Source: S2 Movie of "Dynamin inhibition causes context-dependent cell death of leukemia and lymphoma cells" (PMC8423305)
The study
The authors treat human leukemia cell lines, grown in suspension, with small-molecule inhibitors of dynamin, a GTPase involved in clathrin-mediated endocytosis and cytokinesis, and test how the cells respond.

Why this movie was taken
It is the drug-treated recording of CCRF-CEM cells, a human T-lymphoblast line used as a model for acute lymphoblastic leukemia; a separate movie shows the same cells without drug. The dynamin inhibitor MitMAB (5 µM) was added at 0 min. The medium contains two dyes: a CellEvent caspase-3/7 probe (green), which reports active caspase-3/7, and DRAQ7 (red), a nuclear dye that enters only cells with a permeabilized plasma membrane. Both are overlaid on a grey differential interference contrast (DIC) image. Single panel, 10X objective, one image every 10 min, 144 frames; the printed clock (h:min) runs from 00:00 to 23:50. Scale bar 50 µm.

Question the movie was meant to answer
Over about a day with the drug, do the cells change in appearance or in either fluorescent signal, and if so, when and in which cells?

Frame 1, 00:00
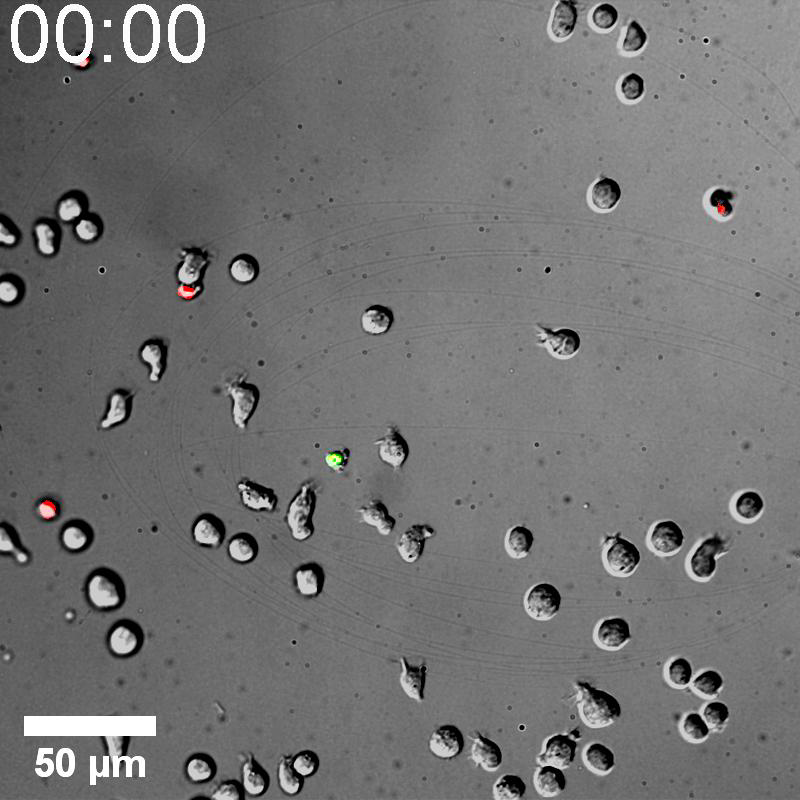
CCRF-CEM cells are T lymphoblasts that grow unattached and keep dividing. Each has a large nucleus, a thin rim of cytoplasm and an actin cortex that lets it crawl. Dynamin normally assembles around the necks of clathrin-coated pits and uses GTP hydrolysis to pinch vesicles free, and it also contributes to the final separation of daughter cells. MitMAB, a positively charged amphiphile, is known to interfere with dynamin's binding to membrane lipids, so the drug could disturb receptor uptake and division, though such a molecule may also act on membranes directly. The two dyes separate steps of death: the CellEvent probe reports caspase-3/7 cutting its substrate, and DRAQ7 reaches DNA only once the plasma membrane leaks.

At drug addition the population is largely healthy. Nearly all of the several dozen cells exclude DRAQ7 and show no caspase signal. Many are round, while others are polarized, with a ruffled end and a tapered one, as expected of crawling lymphoblasts with a working cortex. About four DRAQ7-positive cells or remnants, one pressed against an intact cell, and one small, shrunken body carrying both CellEvent and DRAQ7 signal are already present. They probably represent the culture's background death, since the drug has had essentially no time to act.

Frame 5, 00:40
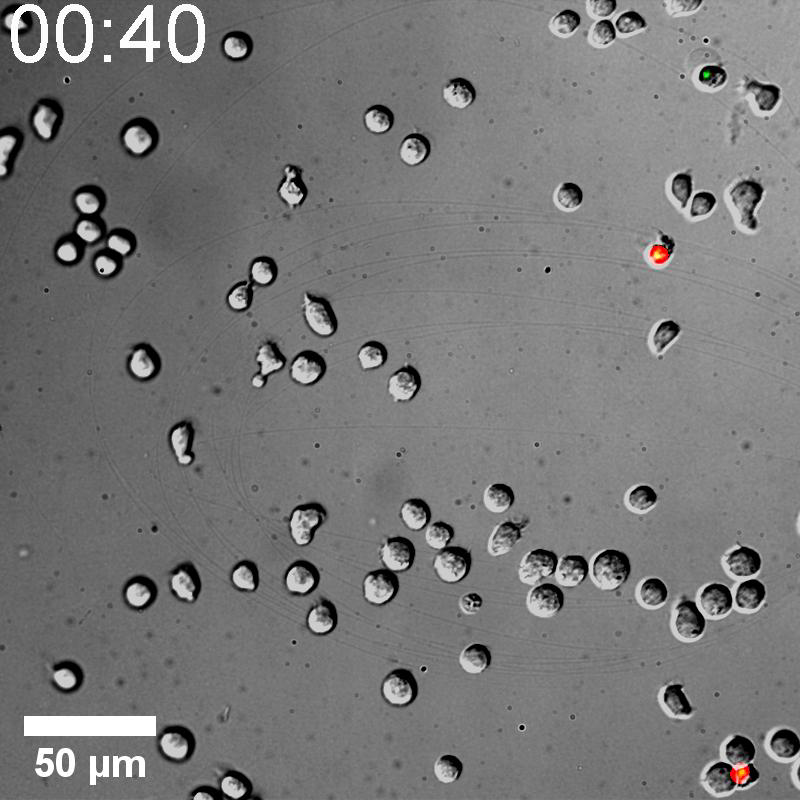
The lymphoblasts are losing their crawling shape before any wave of death begins. Among isolated unlabelled cells, elongated ones fall from roughly 40% at the start to about 15% by 00:40, and more cells are smooth and round. An early effect of the drug on membrane traffic or the actin cortex could stop cells polarizing; handling, settling or cell exchange could contribute.

Nearly every lymphoblast still excludes DRAQ7 and lacks caspase-3/7 signal. The few labelled cells are partly a different set, because suspended cells drift through the field. The DRAQ7-positive cell at the left drifts out, while others come in at the opposite edge, apparently already labelled. One of these has caspase-3/7 activity without DRAQ7, beside a faint membrane balloon, which fits apoptosis with the nucleus still sealed off. Another carries both signals, so its membrane has failed too. Since their onset was not seen, they cannot be attributed to MitMAB. The higher cell number probably reflects drift, not division.

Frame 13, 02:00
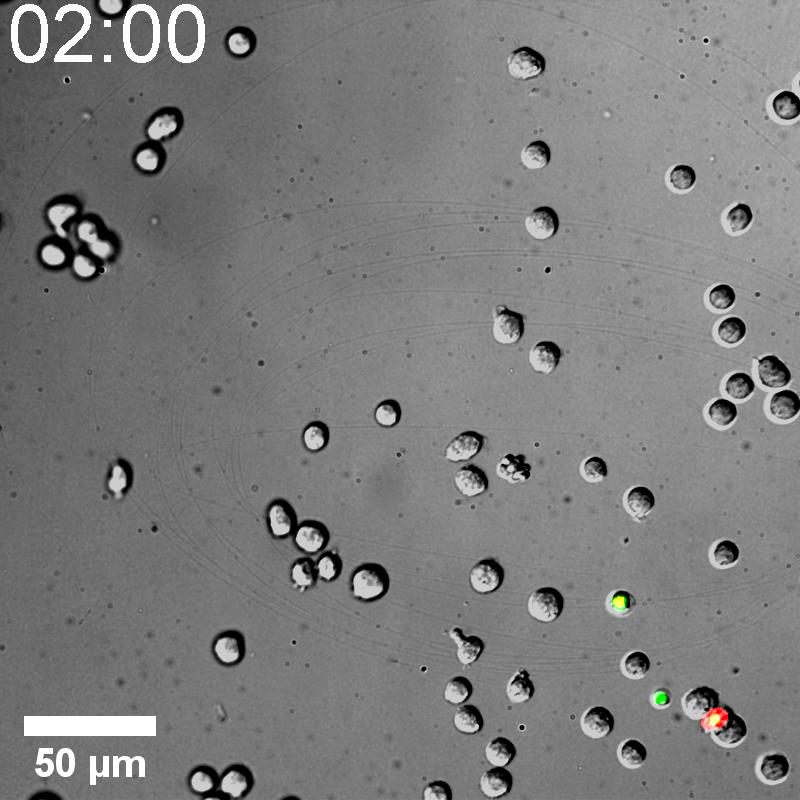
Most lymphoblasts remain alive two hours into MitMAB, still excluding DRAQ7 and lacking caspase-3/7 signal. Two small, shrunken cells now carry active caspase-3/7, one with DRAQ7 also in its nucleus, but both were already labelled when first seen, so they may have drifted in and do not date a drug response.

The more telling cell is an unlabelled one whose surface has broken into many lobes by 01:50 and stays lobed at 02:00. Its cortex is probably contracting hard and pushing the membrane off as blebs. This could be early apoptosis before enough probe has been cleaved, or blebbing without caspase-3/7; its membrane still keeps DRAQ7 out.

The population keeps losing polarity: elongated cells are now only about one in ten of the isolated unlabelled cells. A few tapered or tailed ones remain, so some cells can still polarize their cortex. The DRAQ7-positive remnant stays attached to unlabelled neighbours, showing that contact with a corpse has not killed them.

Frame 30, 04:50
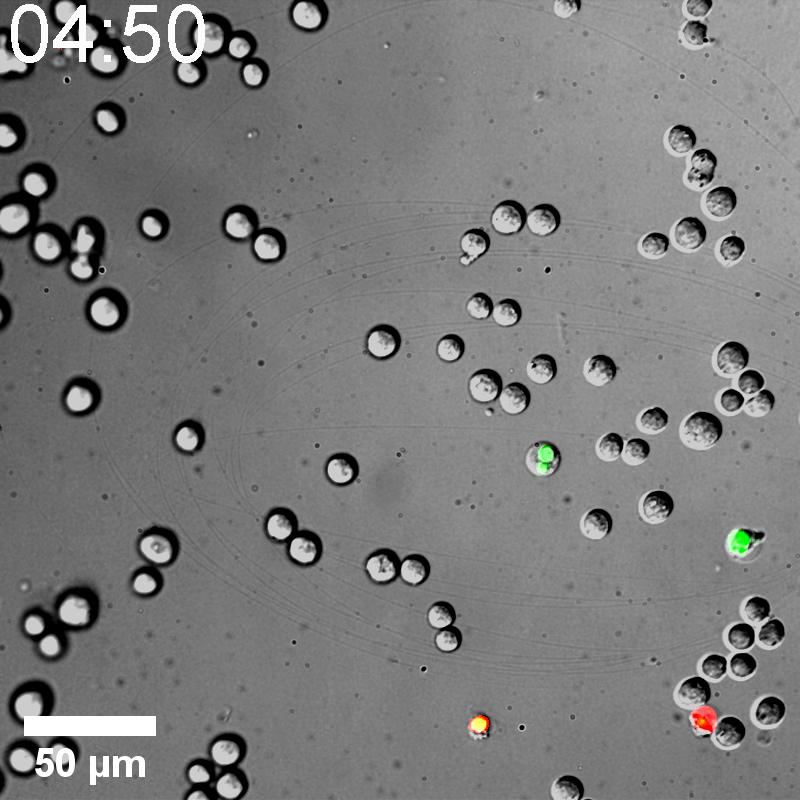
MitMAB-treated cells are now entering apoptosis within view, though only a few. The lobed lymphoblast of 02:00 is probably the first dated case. The cell at its place is round by 02:10 with a granular interior, shows a trace of CellEvent from 02:50 and clear signal by 03:10, and by 04:50 carries separate bright bodies without DRAQ7. Violent blebbing therefore came about an hour before detectable caspase-3/7 activity. The freed dye binds DNA, so the bodies are probably condensed, fragmenting chromatin inside a still-sealed membrane.

A second caspase-positive cell with a clear membrane balloon enters already labelled at 02:40 and excludes DRAQ7 for the next two hours, so here too membrane failure lags caspase activity. Another drifting cell is DRAQ7-positive when first seen at 02:50.

Most cells remain alive, and over nine in ten isolated unlabelled cells are now round, with single tapered cells until about 04:30. The loss of polarity is sustained, but its cause is not shown. Touching pairs are common; delayed daughter separation or simple adhesion could explain them. One dated onset cannot separate drug effect from background death.

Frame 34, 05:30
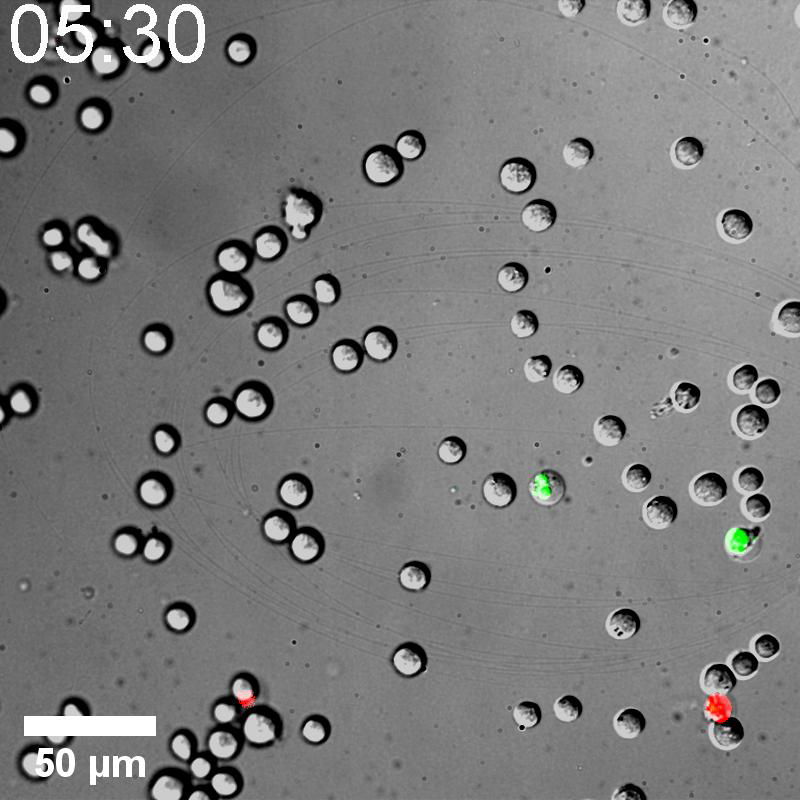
Apoptosis is progressing in cells already committed to it, while a few others show cortical disturbance before any dye signal. In the cell that switched on caspase-3/7 around three hours, the two large bright bodies persist to 05:30 with fainter patches beside them, and a clear membrane balloon now surrounds them; its chromatin is probably condensed into a few masses. It still excludes DRAQ7, so its membrane has stayed sealed for about two and a half hours. The neighbouring ballooned cell also remains sealed.

One large unlabelled lymphoblast, apparently the same cell drifting through, goes from irregular at 05:00 to teardrop-shaped, then to many lobes at 05:20, which it partly keeps. Such fast remodelling suggests actomyosin contraction with blebbing. A smaller unlabelled cell trails a frothy string of vesicles, probably shed blebs. Either could be early apoptosis or drug-stressed membrane and cortex; vigorous crawling could also explain the larger cell.

A small DRAQ7-positive body appears on a cell cluster at 05:20, but its origin is unclear. Most cells remain round and unlabelled, so there is still no wave of death.

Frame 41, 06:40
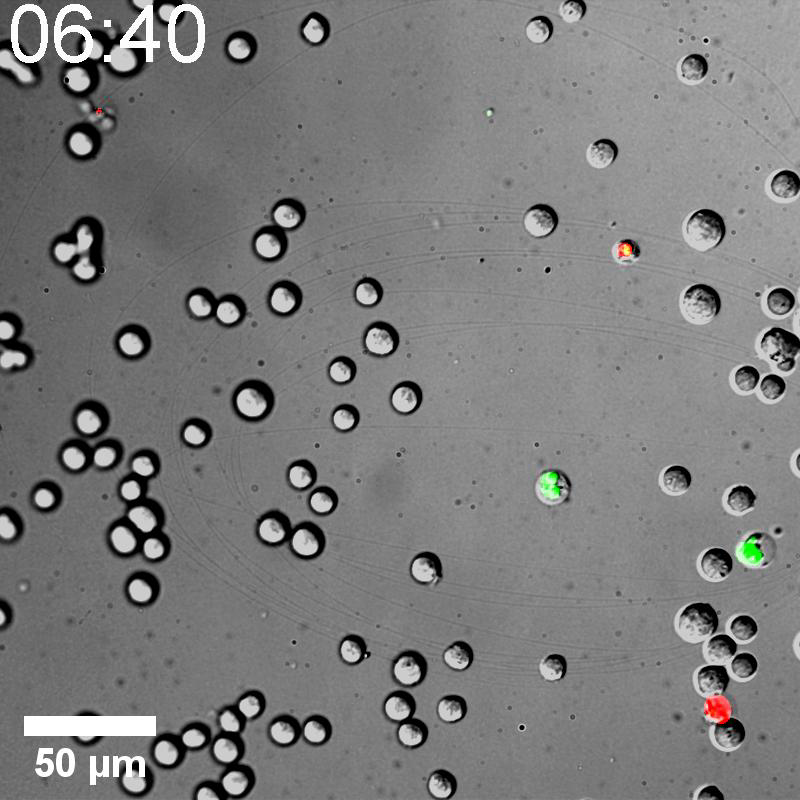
The two caspase-positive lymphoblasts are still dismantling themselves from inside while the surface membrane holds. The one that switched on around three hours keeps a lumpy CellEvent signal to one side of a clear balloon and excludes DRAQ7 at 06:40, so its sealed phase has lasted over three and a half hours. Its neighbour has the same build, with labelled chromatin beside a balloon, probably membrane detached from a weakened cortex.

The large lobed lymphoblast, apparently the same cell drifting across the field, is still irregular at 06:40 and carries neither dye. More than an hour of distortion without detectable caspase-3/7 activity favours sustained cortical contractility, from drug stress or motility, but does not rule out apoptosis still to come.

A shrunken cell drifts in from 05:40 already DRAQ7-positive, and later also shows CellEvent signal; a fragmented DRAQ7-positive remnant appears by 06:00. Neither dates a new death. Most cells remain round and unlabelled, and the neighbours touching the older DRAQ7-positive corpse still exclude the dye.

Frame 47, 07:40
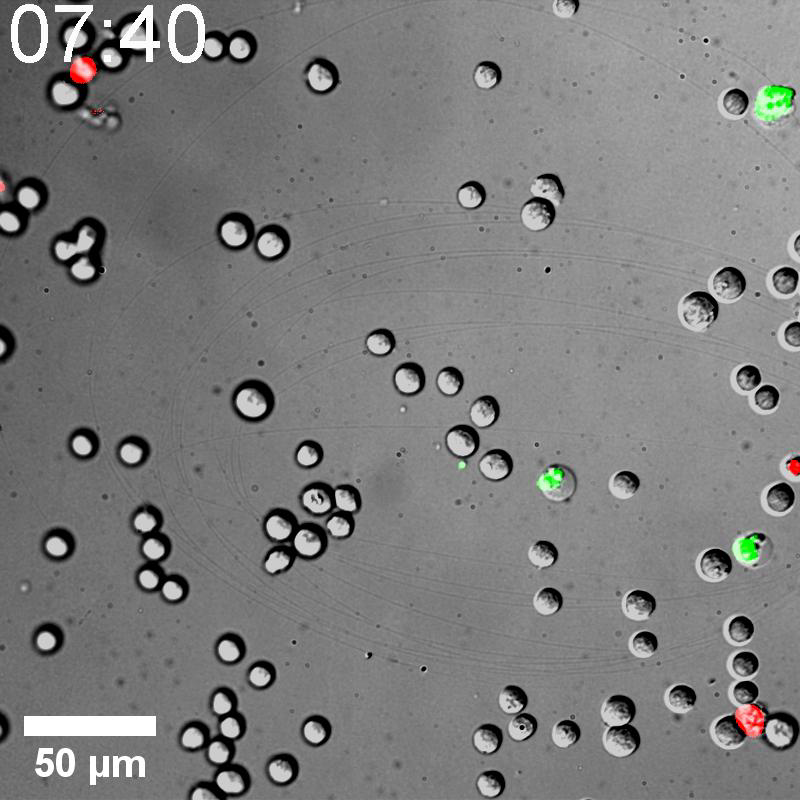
The apoptotic lymphoblast whose caspase-3/7 switched on around three hours changes little in the past hour. Its CellEvent-labelled chromatin stays as a few lumps at one side of the clear balloon, as at 06:40, while the labelled area creeps up by roughly a tenth, probably as more probe is cleaved. Both this cell and its ballooned neighbour still exclude DRAQ7, extending the first one's sealed phase to almost five hours. Apoptosis here has reached a stable plateau rather than moving quickly to rupture.

A large caspase-positive cell with a ragged, blebbed outline and patchy label drifts in around 07:10, also without DRAQ7, and a DRAQ7-positive cell enters near 07:00. Both arrive labelled, so their onset is unknown. The shrunken double-labelled cell shows mostly DRAQ7 as it drifts out, perhaps because CellEvent leaks away, is displaced from DNA or is detected less well near the edge of the field.

The large unlabelled lobed cell left the field, so its fate is unresolved. Other lobed or tapered cells appear around 07:00–07:10, but most are round and unlabelled at 07:40; no general wave of death has begun.

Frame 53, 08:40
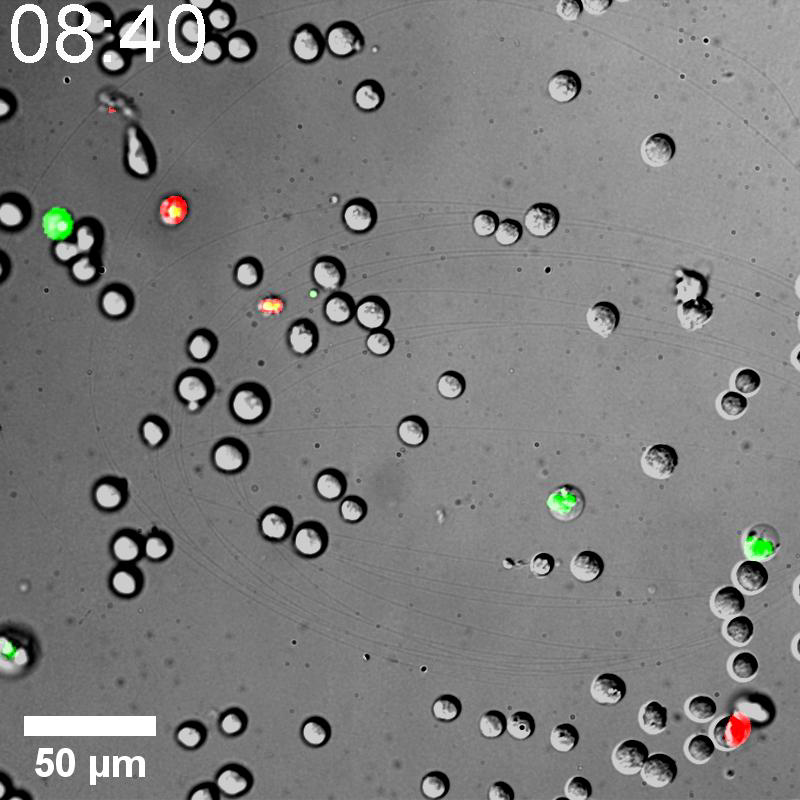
Lymphoblasts already committed to apoptosis are still holding their membranes closed. In both ballooned cells, CellEvent-labelled chromatin stays gathered in a clump, and neither admits DRAQ7. The cell that switched on caspase-3/7 around three hours has now stayed sealed for over five and a half.

A compact caspase-positive cell drifts in by 08:20 and a second, patchily labelled one by 08:40. Both arrive without DRAQ7 and already labelled, so they date no onset.

Two drifting DRAQ7-positive cells show CellEvent signal by 08:40. Having already leaked, they probably died with caspase-3/7 active, and the weaker signal may have emerged as they moved into better focus. That could also explain the earlier double-labelled cell's apparent loss of CellEvent, which I attributed to leakage or displacement.

Surface remodelling persists without either dye: one cell goes from nearly round to teardrop within about 20 minutes, one trails vesicles, and a touching pair becomes strongly lobed. Drug-stressed cortex, motility or early apoptosis remain possible. Most cells are still round and unlabelled.

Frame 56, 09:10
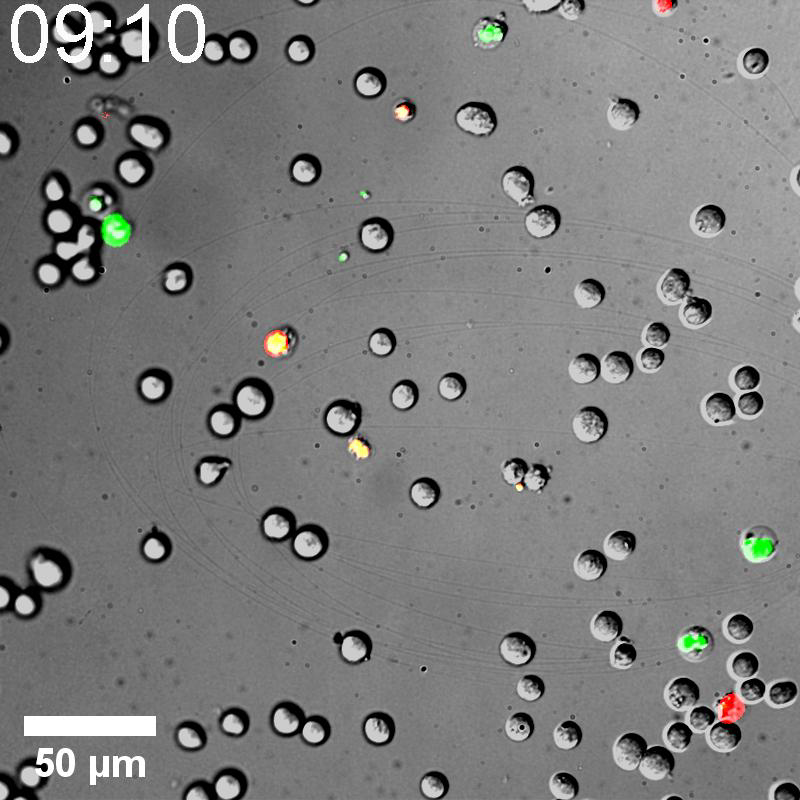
Another apoptosis now becomes visible: a ballooned, vesicle-filled lymphoblast beside a cluster lacks CellEvent signal at 09:00 but has a small labelled spot at 09:10. Its disrupted structure precedes the detectable signal, so caspase-3/7 may have become active earlier, below detection or out of focus. It excludes DRAQ7.

By contrast, the strongly lobed pair seen at 08:40 appears to be nearly round again by 09:10, and the teardrop-shaped cell relaxes to an oval, all without dye. This reversibility favours transient actomyosin contraction or motility over committed apoptosis in those cells.

The two older ballooned cells still exclude DRAQ7, so the one dated to about three hours has stayed sealed for roughly six. In both drifting double-labelled cells, CellEvent signal grows further, supporting improving focus over dye loss. A small double-labelled cell and another caspase-positive, blebbed cell drift in already labelled. Most lymphoblasts remain round and unlabelled; deaths are still scattered.

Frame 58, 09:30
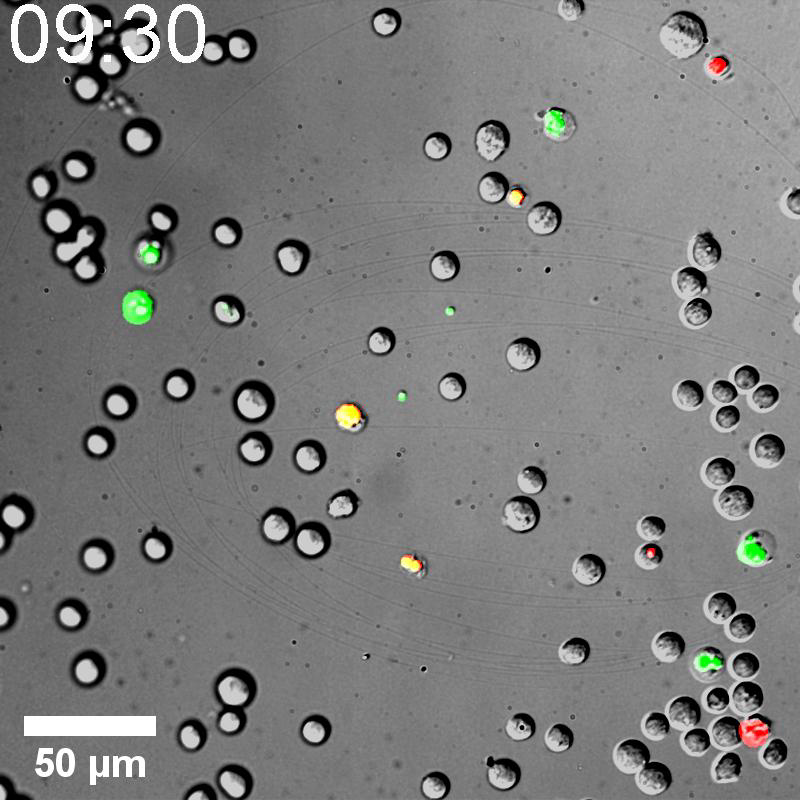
Apoptosis progresses in the newly labelled ballooned lymphoblast: its small CellEvent spot at 09:10 becomes a larger chromatin-like clump by 09:30, while the vesicle-filled surface still excludes DRAQ7. Another cell that keeps a compact outline, apparently unlabelled at 09:10, shows faint signal at 09:20 that persists at 09:30. Caspase-3/7 activity is probably becoming detectable here before gross ballooning, the reverse of the order seen in its neighbour. Two onsets close together are still too few to call a wave.

A DRAQ7-positive spot on one cell of a drifting pair is probably the small double-labelled body already attached to it at 09:10, rather than fresh leakage. The pair's irregular surfaces have smoothed, again favouring reversible cortical remodelling.

An unusually large, granular, unlabelled cell has drifted in. Failed division could produce this size, but its history was not seen. The two older ballooned cells remain sealed, and most cells are still unlabelled.

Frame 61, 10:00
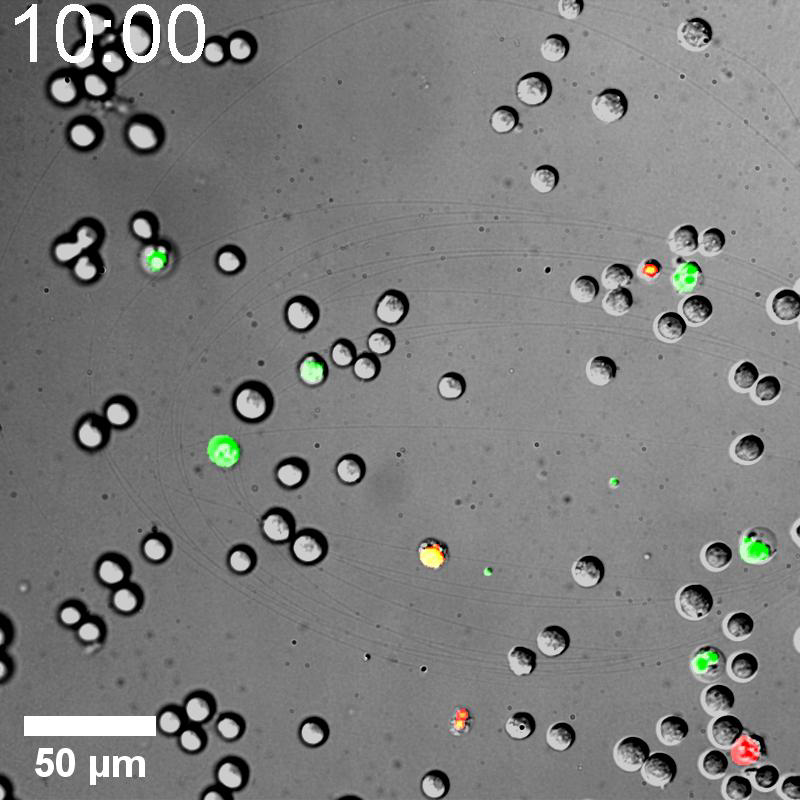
The lymphoblast whose faint CellEvent signal first appeared around 09:20 is now clearly executing apoptosis. Its signal brightens steeply by 09:50 and covers much of the cell by 10:00, as cleaved probe accumulates on DNA. The cell looks smaller and rounder but neither balloons nor admits DRAQ7, so caspase-3/7 activity precedes gross structural collapse here. The blebbed caspase-positive cell near the top now carries several separate bright bodies, probably fragmenting chromatin. Both older ballooned cells still exclude DRAQ7, the dated one about seven hours after onset.

In two of three drifting double-labelled corpses, DRAQ7 becomes more prominent relative to CellEvent, while the largest keeps its balance. The two larger corpses had earlier gained CellEvent as they drifted in from the upper-left edge toward mid-field, so uneven detection across the field may shape these changes. Leakage, displacement from DNA or quenching by DRAQ7 are possible too, and drifting corpses cannot separate them.

The DRAQ7 spot on the drifting pair lies at a cell's edge by 09:40, supporting an attached body. The large granular cell has left, its fate unknown. Most cells remain unlabelled.

